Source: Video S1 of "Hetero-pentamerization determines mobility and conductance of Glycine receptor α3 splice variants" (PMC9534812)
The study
The authors express fluorescently tagged glycine receptor α3 (GlyR-α3, a five-subunit chloride channel) in HEK293 cells and use quantitative fluorescence microscopy and patch clamp to study its two splice variants, L (long) and K (short).

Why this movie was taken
It belongs to the method-validation part. A live, transiently transfected HEK293 cell expresses the L variant tagged with eGFP (GlyR-α3L-eGFP), shown in greyscale, brighter meaning more eGFP signal. It is a confocal series of the bottom membrane at 37 °C, for raster image correlation spectroscopy (RICS). The movie illustrates one region of interest (ROI1, all membrane pixels); the red area outside the cell is most likely the excluded region. The pixel size given for RICS is 50 nm, so the field is about 12.8 µm wide; the scale bar is 10 µm. One image takes 1.26 s to scan, but the interval between the 10 movie frames is not stated. The displayed images may be background-corrected.

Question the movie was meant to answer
How is the receptor signal distributed in the membrane, and how does it vary from frame to frame within the selected region?

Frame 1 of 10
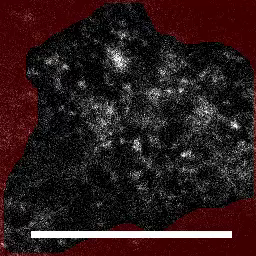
The basal membrane of this living HEK293 cell carries GlyR-α3L-eGFP, a chloride channel built from five α3 subunits around a pore that glycine opens. Each homopentamer could carry up to five eGFPs, so brightness reports local receptor density, not whether channels are open. The L variant differs from K by a 15-residue insert in the intracellular loop between the third and fourth transmembrane helices [PMC8570041]. L has been reported to cluster while K spreads more diffusely. Receptors can diffuse laterally, be held in assemblies, or be exchanged by exocytosis and endocytosis. RICS will use intensity correlations along the scan to measure the mobile receptors; slow or immobile structures must be separated out.

At this moment, the receptors are unevenly distributed. Compact spots a few tenths of a micrometre across and broader patches, the brightest about 1 µm, stand out from a weaker, grainy signal. The membrane between the centre and the lower-left tip is comparatively poor in receptor, at about two thirds of the cell's average, while the tip itself carries an average amount. The spots are probably receptor clusters, but transport vesicles or ER just beneath the membrane would fall within the same confocal slice, and uneven adhesion to the glass could produce broad patches. Much of the finest grain is likely photon noise, and one frame cannot show which receptors move.

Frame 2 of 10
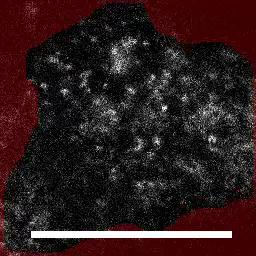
The receptor pool is being rearranged on two scales: broad receptor-rich regions largely hold their place, while many compact assemblies move or turn over. The large patch near the upper edge remains but is less intense and differently shaped, and the wide patch on the right and the poor region toward the lower left also persist. Among the compact spots, one below centre stays nearly in place, whereas the bright spot near the right edge is gone and new ones stand out near the centre and around the right-hand patch.

Some spots could be the same clusters displaced by lateral diffusion, but with an unstated interval and neighbours about 1 µm apart they cannot be matched securely. Such quick change would also fit vesicles moving just beneath the membrane or passing out of the confocal slice, so it does not demonstrate insertion or endocytosis. The lasting patches fit a slower cause, perhaps membrane topography, adhesion or underlying ER.

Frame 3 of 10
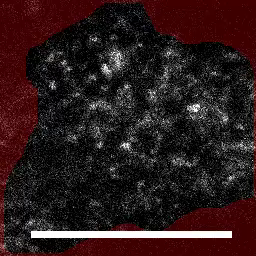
The broad receptor-rich regions are proving less durable than they looked. The upper patch keeps its place but has tightened and gained a dense lobe on its lower-left side, whereas the wide right-hand patch has largely broken up. A compact assembly about 0.6 µm across now stands out at its left margin, so I would no longer group that patch with the lasting structures. Background correction, if it removed static signal, would exaggerate such turnover.

The bright central spot is gone, and so is the pair below centre, with a single spot now to their left. Yet a faint spot lower down stays almost in place, which fits a mix of tethered and mobile assemblies. The new assembly could be the patch's own densest part displaced by about 0.6 µm, several small clusters meeting, or a vesicle or piece of ER entering the slice. Local gains alongside losses, with no overall dimming, argue for redistribution rather than bleaching. The lower-left membrane remains receptor-poor.

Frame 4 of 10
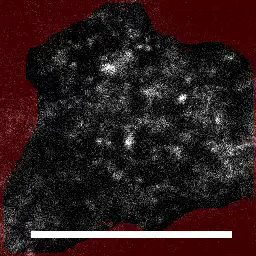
Some dense receptor assemblies now persist long enough to be followed tentatively, as their surroundings keep reshuffling. The lobe on the upper patch has held its place and is now its brightest part, while the patch's former core has faded and weaker signal trails to the upper right. Below centre, the bright spot appears about 0.2 µm away, brighter and elongated, suggesting slow or confined movement.

The assembly that appeared on the right last frame has gone from its old position. A tighter, round spot about 0.4 µm across lies roughly 0.8 µm to its upper left. If they are the same object, its receptors travelled together, as in a bound cluster or vesicle; freely diffusing receptors would tend to disperse. Loss of one object and arrival of another remains possible.

Near the right edge, compact spots have given way to a broader receptor-rich area, while the central spot has widened. These changes could reflect local dispersal, or ER or membrane shifting within the confocal slice.

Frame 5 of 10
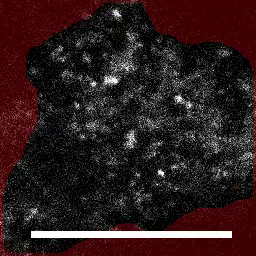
Receptor assemblies in this membrane now differ clearly in how long they stay put. The round spot right of centre has shifted by only about 0.2 µm, against the 0.8 µm suggested for the previous interval. It has either slowed, as a cluster or vesicle would on being tethered, or that earlier match was wrong. A second compact spot has appeared about 0.6 µm beside it, making a pair. The assembly below centre also holds its position, but its peak has softened into an elongated body almost 1 µm long. Its receptors may be loosening within a confined area, or several small clusters may lie side by side.

The upper patch's dense lobe, which I had treated as persistent, is lost from its old site. A compact, elongated assembly lies about 0.7 µm below it, perhaps the same cluster displaced, while diffuse signal remains above. Near-diffraction-limited spots have appeared near the cell's upper edge and lower right of centre, and the broad central spot has gone. Such abrupt arrivals fit vesicles or mobile clusters entering the slice, but do not show membrane insertion.

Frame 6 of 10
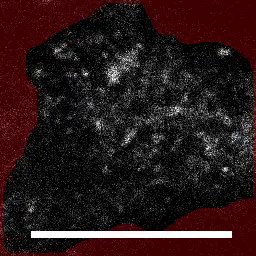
The receptor signal drops as a whole, by about a fifth, after holding steady over the first five frames. The loss is strongest across the lower and lower-left membrane and milder at the upper patch and centre, and haze outside the cell weakens too. Part of the membrane moving relative to the focal plane would fit, as would less excitation light; gradual bleaching alone would have shown earlier. So disappearances in this interval cannot all be read as receptors leaving.

Receptor-rich sites still outlast the compact assemblies within them. The assembly below the upper patch lies about 0.3 µm back toward it, rounder and softer, and continuous with a receptor-rich strip running to the upper right. It may be one cluster wandering within a confined area, or a site where receptors repeatedly gather. The assembly below centre has become a narrower, slanted body about 1 µm long, as loosely held clusters, or a membrane tubule or piece of ER beneath the surface, could.

The small spots at the cell's upper edge and lower right of centre have vanished, as expected for vesicles or mobile clusters passing through. The compact pair right of centre has given way to a dimmer patch about 0.5 µm away, part of a band that now extends toward the right. Near the upper right margin, an existing faint assembly has become denser in place.

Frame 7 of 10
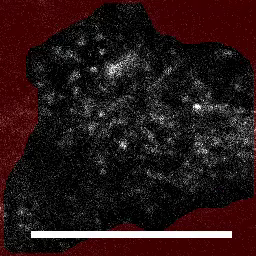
Some of the receptor signal is now arranged in lines, which makes intracellular membrane a stronger candidate for part of it. Right of centre, the broad patch has given way to a very bright spot about 0.5 µm across, roughly 1 µm farther right, with a weaker streak trailing about 1.5 µm toward the cell's right side. A receptor-carrying vesicle beside a tubule or piece of ER could look like this. The streak follows the line of the previous frame's fainter band, so the underlying structure may have persisted. Motion during the scan is an unlikely cause: with a whole image taking 1.26 s, an object would have to cross the streak in a small fraction of a second, far faster than vesicle transport. A fainter oblique line lies higher up.

The slanted assembly below centre has condensed into a compact spot at its former lower-left end, through either gathering of clusters or retraction or tilting of a tubule. The upper assembly has shifted only about 0.25 µm and keeps its strip, supporting confinement. Near the upper right margin, last frame's gain has largely faded, so that densification was transient.

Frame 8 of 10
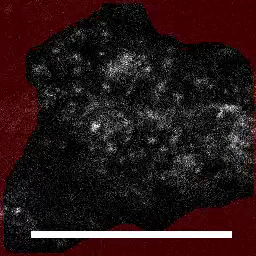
Dense receptor assemblies are loosening while the sites that held them stay receptor-rich. The compact assembly in the upper patch has lost its peak, leaving grainy signal spread over about 2 µm, yet the patch holds nearly the same total signal, so its receptors have mostly spread locally rather than left. This favours a site where clusters gather and disperse over one cluster wandering within it, although membrane or ER shifting in the slice could also blur it.

On the right, the very bright spot is gone, but part of its streak remains, ending in a dense, curved assembly about 1.5 µm farther along. Beyond it, the membrane along the right border of the field has become richer. A vesicle carried along a track or a bending tubule would fit. The oblique line above has broken into separate patches, so it was not a lasting structure.

Below centre, the compact spot has been replaced by a dimmer one about 0.6 µm to the left. Left of centre, a faint site has become a bright spot, through local gathering or a neighbour's arrival. The lower-left membrane stays poor except for one small spot, now brighter near its earlier place.

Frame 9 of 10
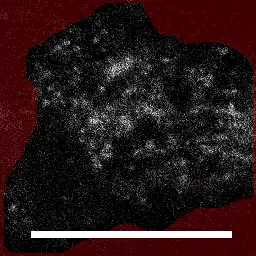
The receptor-rich site in the upper patch has partly tightened again: last frame's loose signal is now an oblique body about 1.4 µm long, its peak denser by about a sixth with the same total signal, and the small spot on its right has faded. This supports a lasting site with changing contents, although one flexible membrane sheet or tubule tilting through the slice would look similar.

To the right, the curved assembly has lost shape, and its brightest remnant lies within about 0.3 µm, so directed vesicle transport gains no support. Part of the streak remains, and several weaker bands now cross this side of the cell. Near the centre, receptor-rich patches have strengthened beside a gap over 1 µm wide that held weak signal before. A second gap, right of and below the upper patch, has been emptying since frame 5. Bands and gaps fit shifting ER or uneven membrane contact with the glass, but clustering could produce them too.

The bright spot left of centre has softened into a broader patch about 0.3 µm away, as a loosening cluster might. The small lower-left spot has dimmed and shifted similarly.

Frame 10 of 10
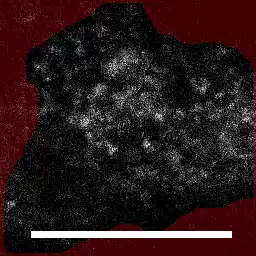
The receptors keep redistributing among sites without settling into a fixed pattern. In the upper patch, the oblique body has softened into a grainy area about 1.6 µm across, a modest change at a site whose total signal barely falls. Below centre the opposite happens: the assembly loses its side arms and condenses into a tight spot within about 0.2 µm of its former peak, as a held cluster might. Left of centre, a compact spot as dense as the earlier patch's peak lies about 0.45 µm farther left. The small lower-left spot also survives, shifted by about 0.2 µm.

The central patch has dispersed, while diffuse receptor signal has spread above it. On the right, the streak has broken into a row of separate patches along its former line, and the weaker bands have become patchy. A persistent ER tubule now seen in pieces, or chance alignment of clusters, would both fit.

Across the movie, receptor-rich sites outlast most of their assemblies. Overall signal is steady in frames 1–5, then about a sixth lower in 6–10, mainly through the lower and lower-left membrane; this step does not look like gradual bleaching. Frame-to-frame change alone cannot separate lateral diffusion from trafficking or membrane moving through the slice; RICS must isolate faster mobility from these slowly changing structures.

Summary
This HEK293 cell displays GlyR-α3L-eGFP, a five-subunit chloride channel, on its basal membrane. Receptors can diffuse laterally, be held in assemblies, or be exchanged with intracellular membrane, so local density depends on all three. Brightness reports tagged receptor, not channel opening. Only frame numbers give timing, because the interval is not stated.

From frame 1, receptors form compact assemblies and broader patches above a weaker signal. Over frames 2–5, most assemblies shift, fade or appear, and the wide right-hand patch breaks up by frame 3. At frame 6 the overall signal steps down by about a fifth and does not fully recover, most strongly in the lower and lower-left membrane. The upper site persists while its contents change: a dense assembly with a strip in frames 6–7, loose signal in 8, a slightly tighter oblique body in 9 and looser again in 10. On the right, a band and streak in frames 6–9 break into a row of patches by 10. A flat level in frames 1–5 followed by a step argues against bleaching alone; membrane shifting relative to the focal plane, or less excitation, would fit, with local redistribution on top.

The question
The movie answers the question partly. The receptor signal is uneven in every frame: submicrometre spots and patches about 1–2 µm across lie in a weaker, grainy signal. The pattern changes between all frames, with neighbouring frames more alike than distant ones. Broad preferences persist: the upper site stays rich, at 1.5–2 times the cell's average, and the membrane between the centre and lower-left tip stays poor, falling from about 0.65 to 0.45–0.5 times the average (compare frames 1, 3, 6, 8 and 10). Compact assemblies are less durable, such as the right-hand one in frame 3. In a companion movie of these same frames, the dense assemblies are overlaid frame by frame, apparently to exclude them, which fits separating them from the dispersed pool.

It does not show how fast receptors diffuse, how many form each spot, or whether all lie in the plasma membrane. In an earlier dataset from the same kind of cells and scan settings, mobile GlyR-α3 diffused at about 0.1 µm²/s [PMC7066057]. Such receptors would spread about 0.7 µm within even one 1.26 s scan, so sites and spots that shift only 0.2–0.3 µm per frame are probably held, slow or bound in larger structures. The unknown interval, photon noise and possible background correction limit tracking. The selection's straight right border is the image limit, not a cell margin.

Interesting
1. The upper site keeps a similar share of receptor while dense assemblies form and loosen within it (frames 1–10). From frame 7 to 8 its peak falls by about a quarter with little loss of total signal; the changes in 9 and 10 are smaller and closer to noise. It could be a confinement zone, or ER or membrane topography beneath it. I am fairly sure the site persists, but unsure of the cause. TIRF single-particle tracking with membrane and ER markers would separate these; photobleaching recovery would test exchange.

2. The lower-left membrane, several micrometres across, stays poor in receptor and becomes poorer from frame 6, when its tip, at or above average in frames 1–4, also dims. Receptors could be excluded there, or the membrane could sit farther from the focal plane; dimming that favours this region and reaches the haze outside the cell leans toward focus or membrane height. The depletion is clear, its cause is not. A uniform membrane dye plus interference reflection imaging would distinguish receptor density from membrane position.

3. Receptor signal forms a band, a streak and a curve on the right (frames 6–9), with patches on the same line in 10. This could be tubular ER, a carrier moving on a track, or chance alignment of clusters; motion during the scan is too slow to draw it. Confidence is low. Faster two-colour imaging with ER and microtubule markers, nocodazole, and a pH-sensitive extracellular tag would test for intracellular membrane.

